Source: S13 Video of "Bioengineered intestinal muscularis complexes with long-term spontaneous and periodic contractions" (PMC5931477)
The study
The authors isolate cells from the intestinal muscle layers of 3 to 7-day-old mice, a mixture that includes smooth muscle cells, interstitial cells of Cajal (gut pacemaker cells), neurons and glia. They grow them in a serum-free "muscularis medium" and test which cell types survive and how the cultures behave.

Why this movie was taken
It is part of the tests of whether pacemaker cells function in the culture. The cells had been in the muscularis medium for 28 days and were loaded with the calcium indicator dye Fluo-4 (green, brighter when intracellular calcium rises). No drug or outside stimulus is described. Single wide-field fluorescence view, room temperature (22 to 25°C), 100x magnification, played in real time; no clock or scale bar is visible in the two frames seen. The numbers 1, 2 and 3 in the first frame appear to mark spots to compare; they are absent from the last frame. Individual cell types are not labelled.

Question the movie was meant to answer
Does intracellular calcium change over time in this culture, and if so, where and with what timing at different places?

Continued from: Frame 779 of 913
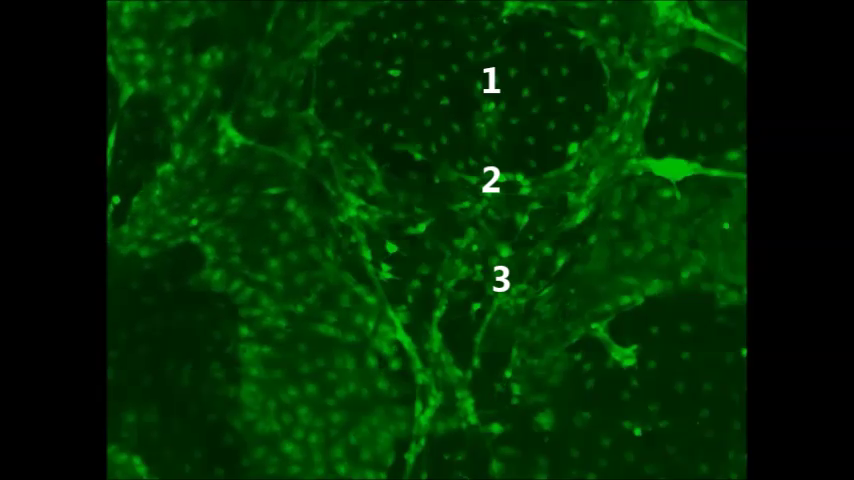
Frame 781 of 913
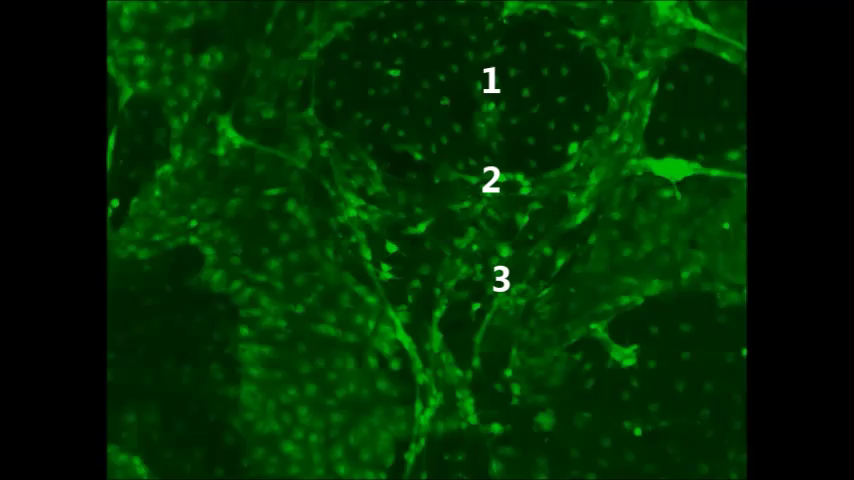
The tenth calcium round is at its height at sites 2 and 3 while a separate pull continues at the far left. Fluo-4 is raised in the cells below digit 2 and in the patch below digit 3, and only slightly in the group below digit 1; the dense sheet has not brightened yet. The order so far is that of earlier rounds.

The attached round cell in the far-left gap moves a little further toward the gap's lower end, and nearby small cells shift slightly the same way. The left bright body and the elongated cell in the sheet stay nearly still. The force therefore acts mainly near the gap, as around frame 135, and probably comes from smooth muscle in the adjoining strip. That muscle could be excited by its own membrane activity, by stretch from the strong twitch near 717, or by a signal from cells out of view.

The video refresh due here may exaggerate small changes, but both the calcium rise and the pull began before it. Recoil is not yet visible.

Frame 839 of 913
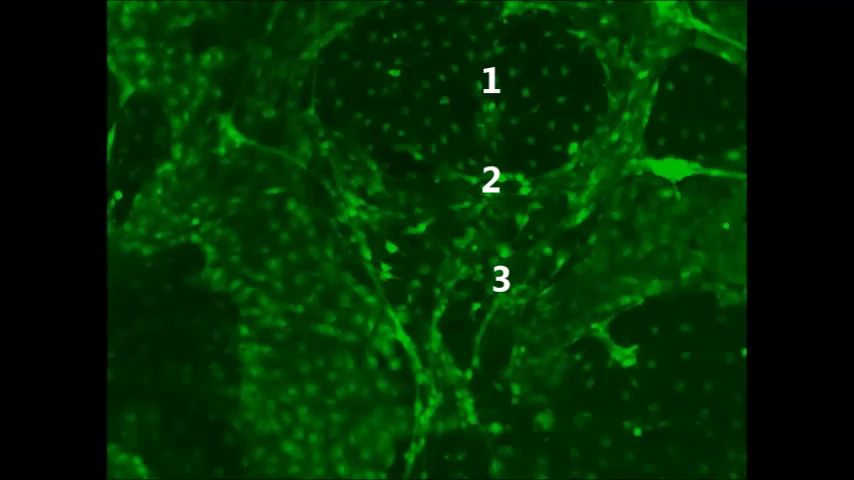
The tenth round reaches the dense sheet, where two contractions overlap. Fluo-4 at the sheet's upper edge rises near frame 786, about 8 frames after site 3, and the elongated cell of the sheet is pulled furthest near 795, as after every earlier round. At the same time the pull near the far-left gap peaks: the attached round cell is drawn toward the gap's lower end, and the left body and gap-edge cells move the opposite way along the tissue from their usual shift with the sheet. Most of the recoil is over by 820, and the tissue holds still through 839.

The sheet's twitch therefore belongs to the calcium rhythm, while the gap pull seems to have its own source; near frame 135 it occurred with sites 1 to 3 at rest. The tissue beside site 3 moves only weakly, in keeping with its small calcium rise.

The strong body pull and then a gap pull now occur twice, near 36 and 135 and near 717 and 791. The unequal delays suggest loose coupling, stretch or chance, not one conducted wave.

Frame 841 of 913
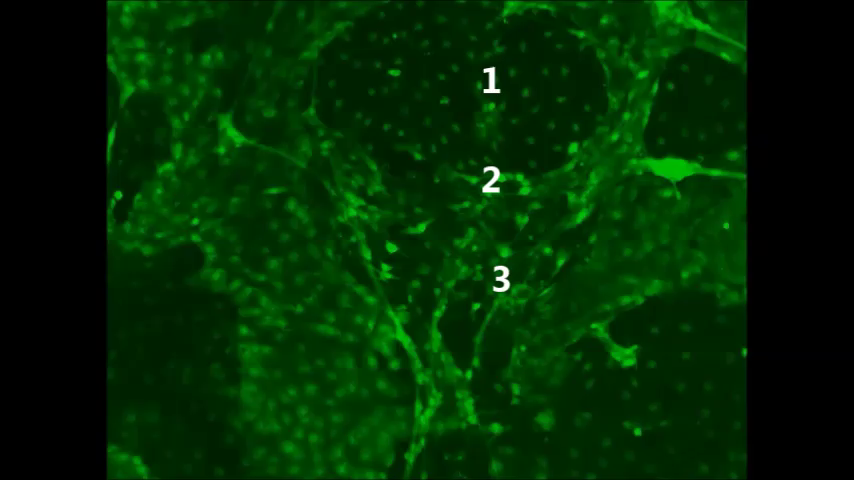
The muscle-layer tissue is at rest after the sheet's twitch. The left bright body and its process, the attached round cell in the far-left gap, the elongated cell in the dense sheet and the cords running toward site 3 all hold their places, so the recoil looks complete and smooth muscle myosin is probably back at its resting activity, with cytosolic calcium low.

Fluo-4 shows no local rise at sites 1 to 3. The group between sites 1 and 2 keeps its faint, diffuse signal, and neither it nor the cells along the left cord brighten in a way that spreads. Many unrelated cells across the cords and sheet change slightly in texture at once, which is the video refresh due 60 frames after frame 781 and not a calcium change shared through coupled cells.

Two frames are too short to show slow pacemaker calcium cycling, so this pause does not test whether the two contractile groups are linked.

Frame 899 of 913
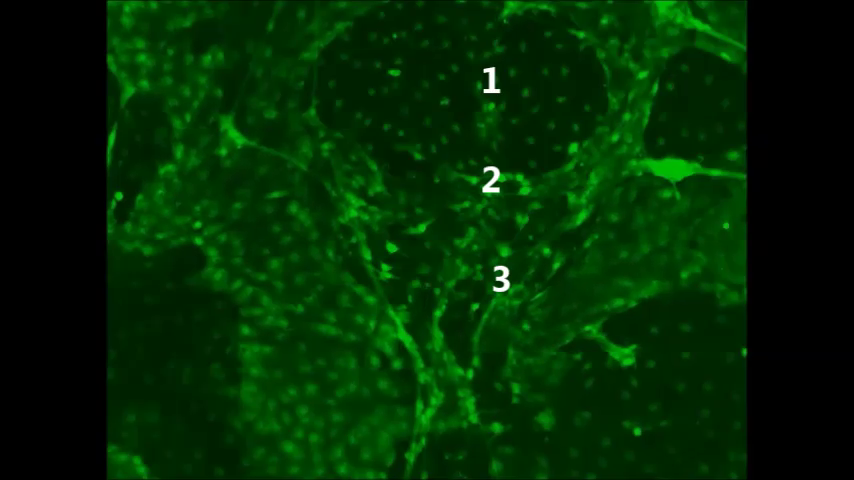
An eleventh calcium round crosses the sites after the longest wait but one, and the tissue beside site 3 contracts strongly again. The group below digit 1 barely brightens, near frame 879. The cells below digit 2 rise near 883, the patch below digit 3 near 890 and the upper edge of the dense sheet near 896. From about 892 the forked bright structure at the edge of the sparse patch and the strip leading to it are pulled toward the strand below site 3, near their furthest by 899. The far-left dense sheet shortens slightly later, with its elongated cell tilting. One calcium round thus recruits both regions.

The site 3 rise is nearly twice that of the two rounds before, and the contraction there is several times larger. About 112 frames have passed since the previous round, against 71 and 74 before those weak ones, so the cells have probably had more time to refill stores and recover excitability.

The leading group has almost fallen silent, yet the order continues. The trigger may lie in cells that its faint signal no longer represents. Recoil is not yet visible.

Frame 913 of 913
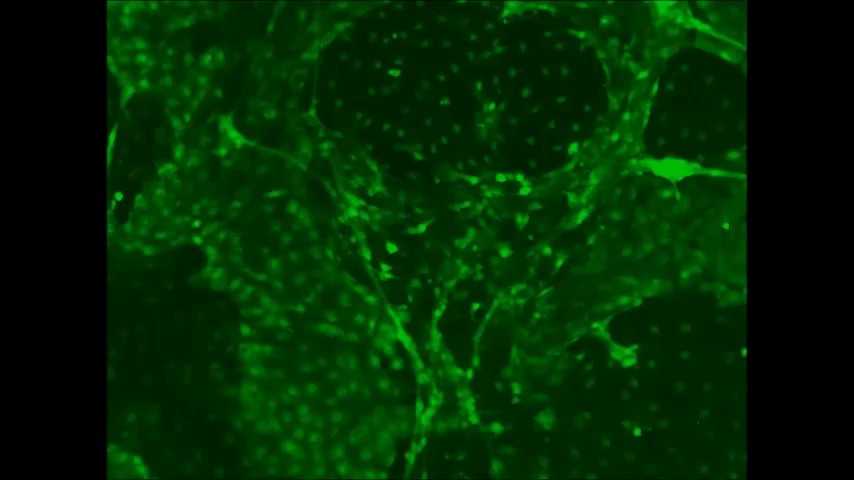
The strip beside site 3 relaxes as its calcium falls. The forked structure's arm shifts back toward the sparse patch from about frame 901, and Fluo-4 in the patch below digit 3 declines toward rest by 913. Smooth muscle there has probably released myosin tension, with stretched matrix and junctions supplying the recoil. The dense sheet reaches its peak shortening near 903 and is returning, a little behind the strip as in every round. The cells below digit 2 remain partly raised. The bright cells now visible at site 2 are partly ones the digit had covered.

Overall, this unstimulated culture produces eleven calcium rounds, usually in the order site 1, site 2, site 3, dense sheet, each followed by local contraction. Intervals at site 3 range from 66 to 114 frames, so the activity is periodic but not strict. A second group of muscle at the far left contracts on its own schedule. A leading pacemaker site and conducted excitation fit best, but the cells are not identified; cell-type markers and a gap-junction block would test this.

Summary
This 28-day culture of gut muscle-layer cells produces spontaneous calcium rounds that precede contraction. Times are frame numbers; the frames carry no clock, but a companion movie of the same study plays at about 30 frames per second.

Eleven rounds occur. Fluo-4 reaches half its rise at site 3 near frames 8, 74, 149, 239, 337, 431, 545, 633, 704, 778 and 890. The mean interval is 88 frames (range 66 to 114), or roughly 3 s if this file plays at the same rate. Tissue beside site 3 begins to shorten a few frames after calcium rises there, and the dense sheet shortens as its own signal rises, then recoils. A separate region around the left bright body and far-left gap pulls near 36, 135, 717 and 791. The brightening over the sheet near 191 is an out-of-focus body floating past.

In mouse colon, calcium rises in interstitial cells of Cajal, open Ano1, precede smooth muscle calcium and contraction, and pass through gap junctions [PMC7806270]. The order seen here is consistent with that chain.

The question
Yes: intracellular calcium changes repeatedly, in place and in sequence. The small cell group below digit 1 usually rises first, then cells below digit 2, the thin patch below digit 3, and the upper edge of the dense sheet. In the first three rounds the marked sites fire within about 3 frames where all three onsets can be timed. From the fifth to the eighth round site 1 leads site 3 by 9 to 17 frames. The sheet follows site 3 by 5 to 10 frames throughout (about 7 on average). The rises at sites 1 and 2 occur without movement and between video refreshes, so they are not artefacts; at the sheet, tissue bunching may add to the signal. The movie does not identify the cells or prove conduction.

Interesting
1. The leading group's rise shrinks from about 16 to under 2 grey levels while its resting signal stays level, yet sites 2 and 3 keep firing. Its trigger may be failing, or another cell may take over. Confidence in the fading is high, in the cause low. Cutting out or silencing this group, and later staining for Kit, would test it.

2. The left region contracts outside the rhythm: the pull near 135 falls while sites 1 to 3 are at rest. It may have its own source, or be recruited only sometimes. Confidence that it is not locked to the rounds is moderate, with four events. Longer recordings with a gap-junction blocker or tetrodotoxin would help. In a companion movie, niflumic acid, a blocker of calcium-activated chloride channels, nearly stops contraction, so the same drug could test whether both regions need Ano1-type drive.

3. Several single cells between sites 2 and 3 brighten slowly, mainly after frame 480, and stay bright while sparse-patch cells fade. This could be slow calcium loading or injury in one cell type. Confidence in the brightening is high. A ratiometric dye and cell-type staining would show whether resting calcium really rises.

